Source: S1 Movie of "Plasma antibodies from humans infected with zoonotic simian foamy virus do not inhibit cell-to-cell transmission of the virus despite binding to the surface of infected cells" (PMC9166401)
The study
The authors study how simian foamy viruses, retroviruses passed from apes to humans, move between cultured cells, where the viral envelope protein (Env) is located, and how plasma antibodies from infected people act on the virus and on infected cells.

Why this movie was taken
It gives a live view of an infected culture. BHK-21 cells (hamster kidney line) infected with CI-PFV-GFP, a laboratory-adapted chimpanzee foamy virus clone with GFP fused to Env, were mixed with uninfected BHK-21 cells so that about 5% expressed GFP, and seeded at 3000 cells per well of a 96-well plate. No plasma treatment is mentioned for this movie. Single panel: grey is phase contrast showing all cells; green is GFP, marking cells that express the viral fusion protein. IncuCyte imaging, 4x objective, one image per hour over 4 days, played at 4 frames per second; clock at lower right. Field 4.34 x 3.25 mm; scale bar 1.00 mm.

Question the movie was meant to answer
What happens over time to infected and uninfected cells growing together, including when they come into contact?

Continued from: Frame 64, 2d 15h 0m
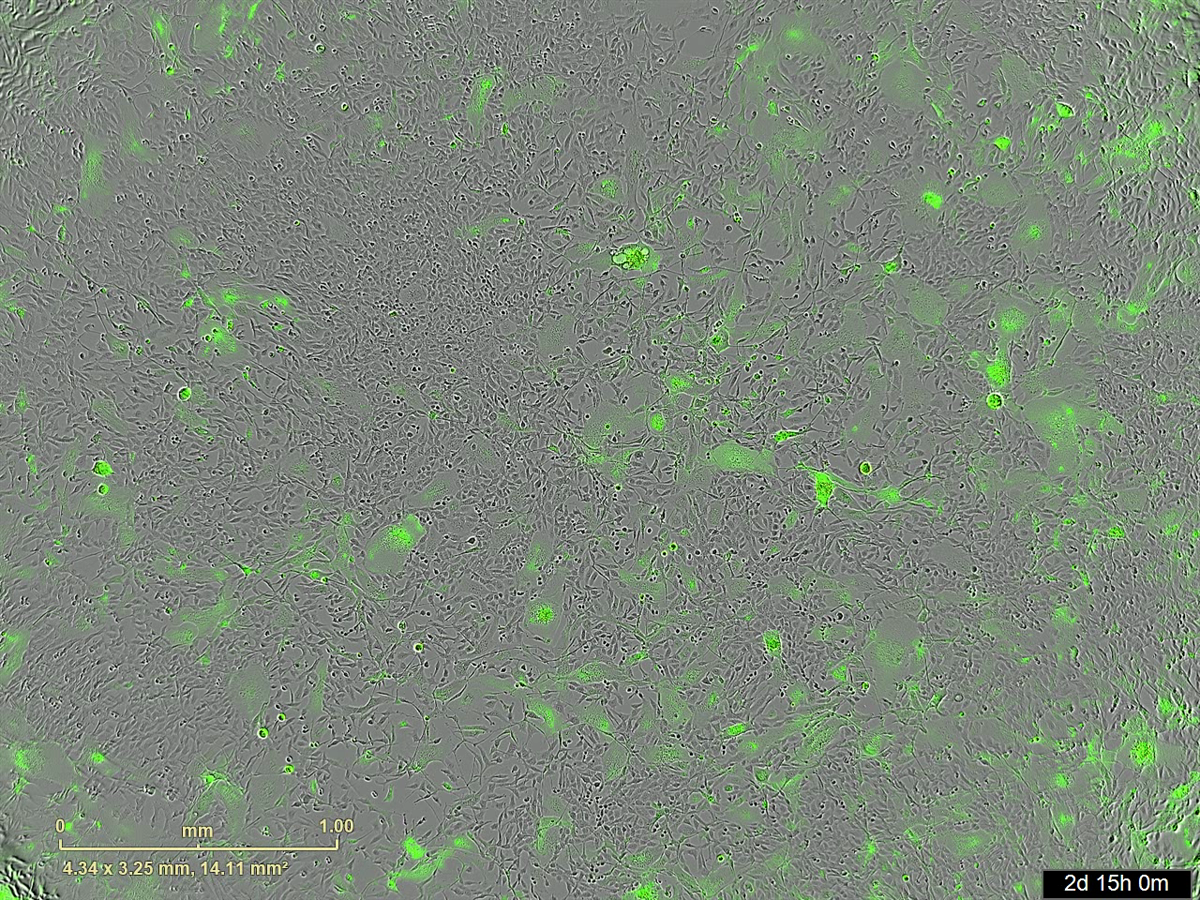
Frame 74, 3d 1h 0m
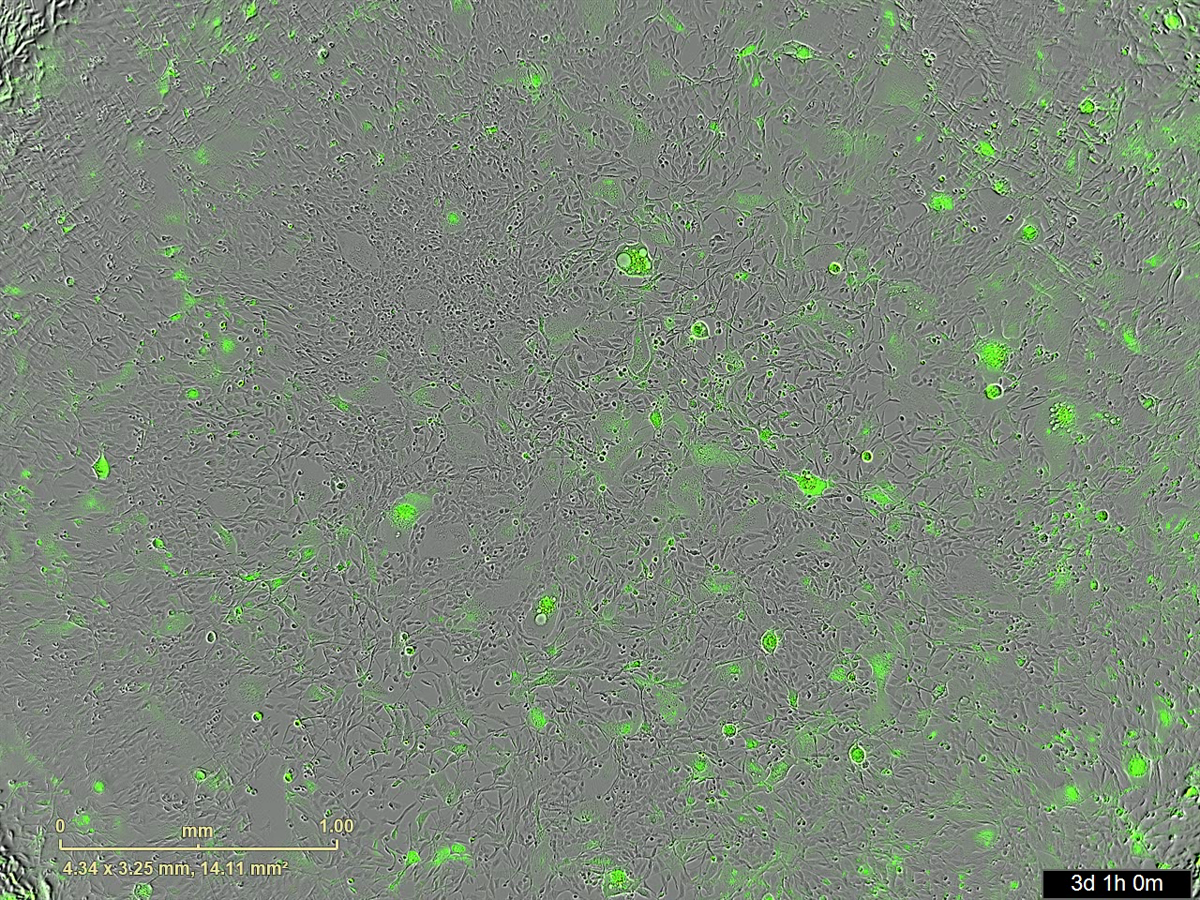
Syncytia now contract and vacuolate more than they form, although one convincing fusion still occurs. Near the right edge, the Env-positive oval and the disc above it draw a bridge between them at 2d 16h, become a single rounded body by 2d 17h, and stay one granular mass for the next eight hours. That persistence favours true fusion over contact. The adjoining sphere briefly becomes irregular at 2d 16h, rounds again, and ends beside this mass without joining it.

The broad sheet beside them turns speckled by 2d 17h and draws inward by 2d 20h, while the specks enlarge into clear spheres around an Env-bright core. Small vacuoles swelling and coalescing explain this better than fragmentation. The body above the well's centre carries a vacuole about 50 µm across, and a positive disc below the centre develops one of about 40 µm over its thin, still-spread margin. Swollen endosomes, lysosomes or ER could all produce such vacuoles; the movie cannot tell which.

The strands beside the chain-derived body thin out, which suits retraction fibres better than a fusion bridge. The angular syncytium has nearly faded. The culture has stopped getting denser, and is about a fifth sparser than the paper's uninfected well at this time although it began denser. Rounded, refractile cells are about as common in both wells, so their presence is not yet a sign of infection.

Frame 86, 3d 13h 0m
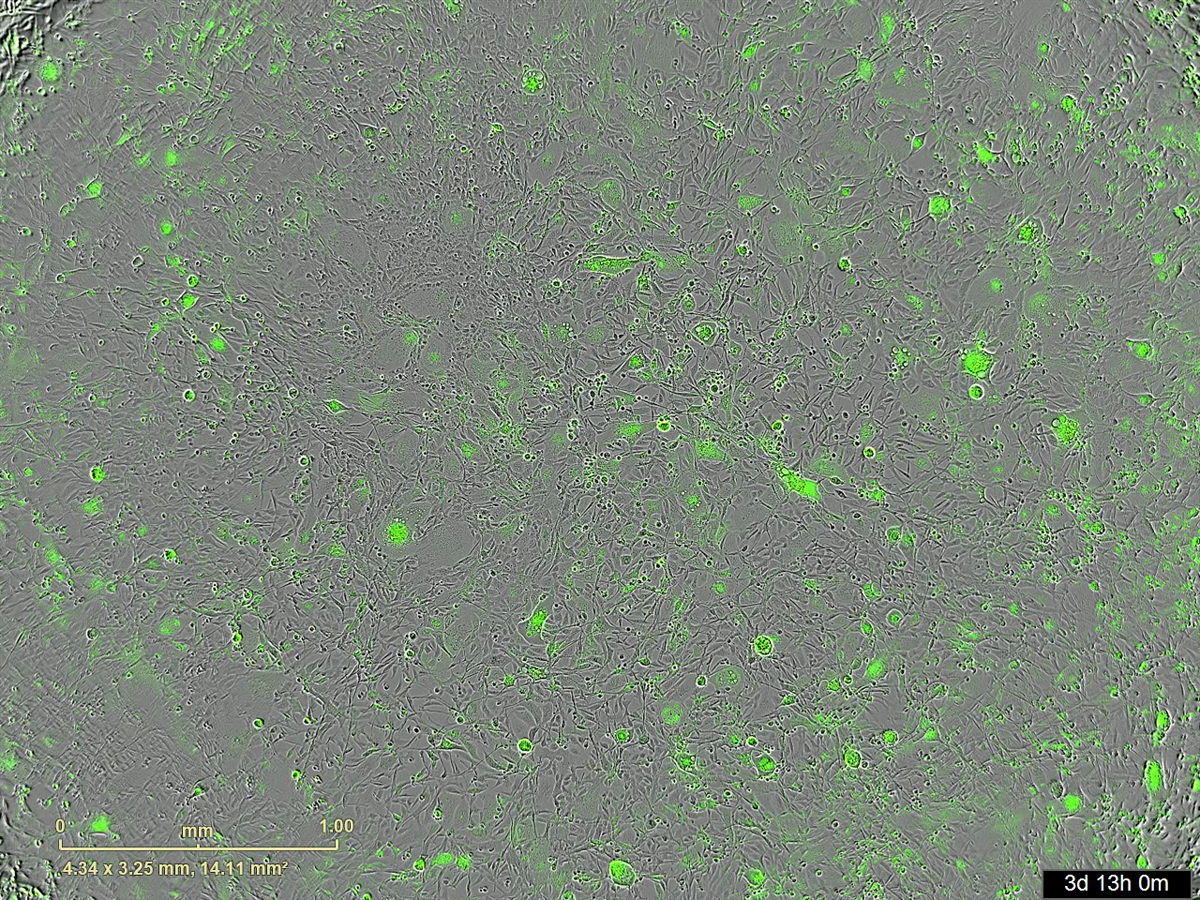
Vacuolated syncytia prove able to recover, while small-cell loss begins to set the infected culture apart. Above the well's centre, the vacuoles disappear between about 3d 3h and 7h, and the body flattens into a long, granular, Env-positive cell. The disc below the centre loses its vacuole by about 3d 9h and elongates. Both must have kept their membranes and contractile cortex, so vacuolation alone does not mark death; the vacuoles may have emptied to the outside or lost their fluid. The cluster near the right edge stays one granular body as its vacuoles coalesce into fewer, larger ones, some over 40 µm across, and then subside after about 3d 11h.

Lower on that side, a patch of faint positives turns beaded by 3d 7h–9h and then fades, a stronger case for breakdown. Several broad, dim sheets shrink, while small, round Env-positive bodies become more numerous. The sphere beside the fused mass presses against it, then separates, so prolonged contact still did not fuse them.

Rounded cells and debris accumulate between the spindle-shaped negatives. In the paper's uninfected well, which is denser, refractile cells become fewer over the same hours, so crowding or spent medium alone does not explain this; infection probably contributes.

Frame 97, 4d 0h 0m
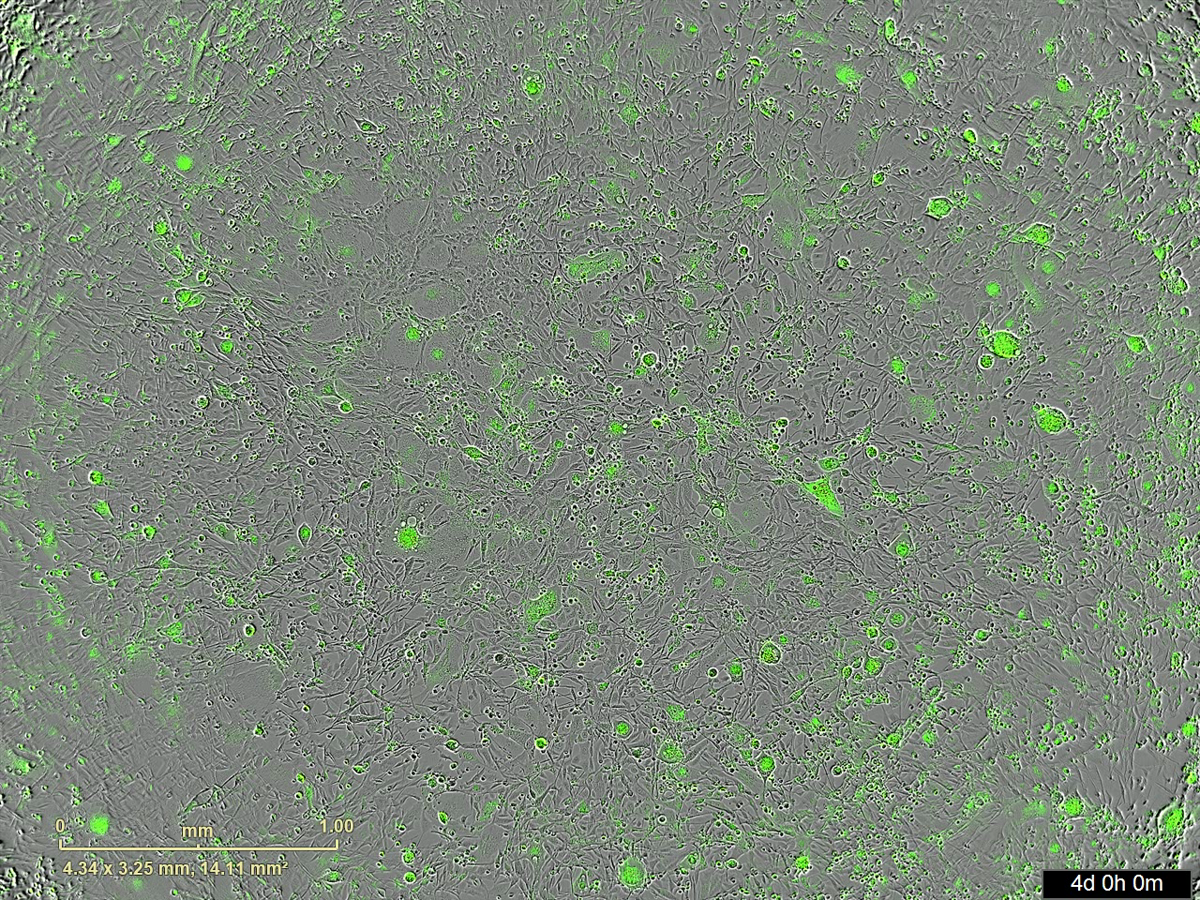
The surviving syncytia are mostly consolidating and reshaping rather than growing, while small-cell damage mounts around them. The formerly vacuolated body near the right edge pulls in its ragged margin and by 3d 22h is a smooth, sharply bordered oval that stays Env-positive, so it has kept its integrity. Nearer the centre, a lobed positive draws into a triangle with a tapered tail by about 3d 18h, showing that its cytoskeleton still generates tension and adhesion. The recovered bodies above and below the well's centre widen and dim, probably as they flatten.

The fused mass remains one body, and the sphere presses against it again by 3d 22h but keeps its own border, so even repeated contact does not ensure fusion.

Rounded, refractile cells and beaded debris now line the spaces between spindle-shaped negatives and cover about three times the area they do in the paper's uninfected well, which stays a tight, continuous layer. Crowding and spent medium should be at least as severe there, so the loss is probably due to infection, perhaps including cells too dim to count as positive. In other foamy viruses the viral transactivator Tas can itself slow division or trigger apoptosis [PMC8837258]. Many negatives still look intact at four days, so Env-driven fusion has produced large syncytia without consuming the culture.

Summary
Foamy-virus-infected BHK-21 cells make Env-GFP. Env that reaches the cell surface can fuse them to neighbours, and merged cells then share cytoplasm. At 0 h the positives are scattered single cells among sparse negatives. By 10 h the cells have spread and met, and positives brighten and enlarge steadily, probably through late expression and division of infected cells as well as new infection. Broad candidates for syncytia are present by 23 h. From 1d 9h to 2d 10h, large Env-positive bodies reach hundreds of micrometres, crawl, touch and part; some apparent fusions prove to be only contact, some bodies seem to pull themselves apart, and some round up into lobes and respread, as in abnormal division. Env-positive area peaks at about 2d 6h. The most convincing fusion forms near the right edge by 2d 17h and persists. From about 2d 10h, contraction, rounding and vacuolation dominate, although several vacuolated bodies recover. By 4d the broad sheets have largely given way to compact positives amid rounded cells and debris. The negatives form a dense layer in which many spindle-shaped cells look intact, but it is sparser than in the paper's uninfected well.

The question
The movie answers this partly. Infected cells become large Env-positive bodies, very probably syncytia, that move, contract, vacuolate and partly break down, while GFP-negative cells proliferate around them; the frames at 0d 23h, 1d 22h, 2d 10h and 4d 0h show this course. Contact sometimes leads to apparent fusion, best supported by the mass that stays single after 2d 17h and by the three chain bodies that become two, but many contacts separate again. Growth beside negatives suggests that syncytia absorb them, though hourly low-magnification images resolve neither membranes nor nuclei. New infection by virions cannot be separated from fusion, inherited infection or late expression. The uninfected BHK-21 well (S3 Movie) shows no GFP-positive bodies and none of the obvious large vacuoles in the areas examined, though it has a few large granular cells, so size alone does not prove fusion. It becomes denser although it began sparser, and refractile cells and debris fall after three days there but roughly double here. The late loss is therefore probably due to infection, with one well of each as the limit.

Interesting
First, the sphere near the right edge repeatedly touches an Env-positive mass from 2d 17h to 4d without merging. It may have too little surface Env, lack accessible receptors, or have a stiff cortex. The non-merging is fairly sure, the cause a guess. Surface Env staining and two-colour cytoplasmic mixing between paired infected and uninfected cells would test it.

Second, three bodies filled with clear vacuoles, some 40–50 µm across, and later lost them: the one above the well's centre from 2d 10h to about 3d 7h, and two others that emptied between about 3d 9h and 3d 17h. Vacuolization is a known foamy virus effect in culture [PMC3185757], but recovery shows it need not mean death. I am fairly confident of the recovery; the vacuoles' origin is a guess. Markers for lysosomes and ER, a fluid-phase tracer and a membrane-permeability dye would test it.

Third, area in large Env-positive bodies falls by about four-fifths between 1d 22h and 4d, while small positive bodies and granules roughly double in number after 2d 10h, so total Env-positive area drops by a third and then partly recovers. Contraction, syncytium death, division or new infection of small cells could each contribute, and some small granules may be debris. Sorting late negatives and small positives for proviral DNA and Gag, beside a viability dye, would separate these.

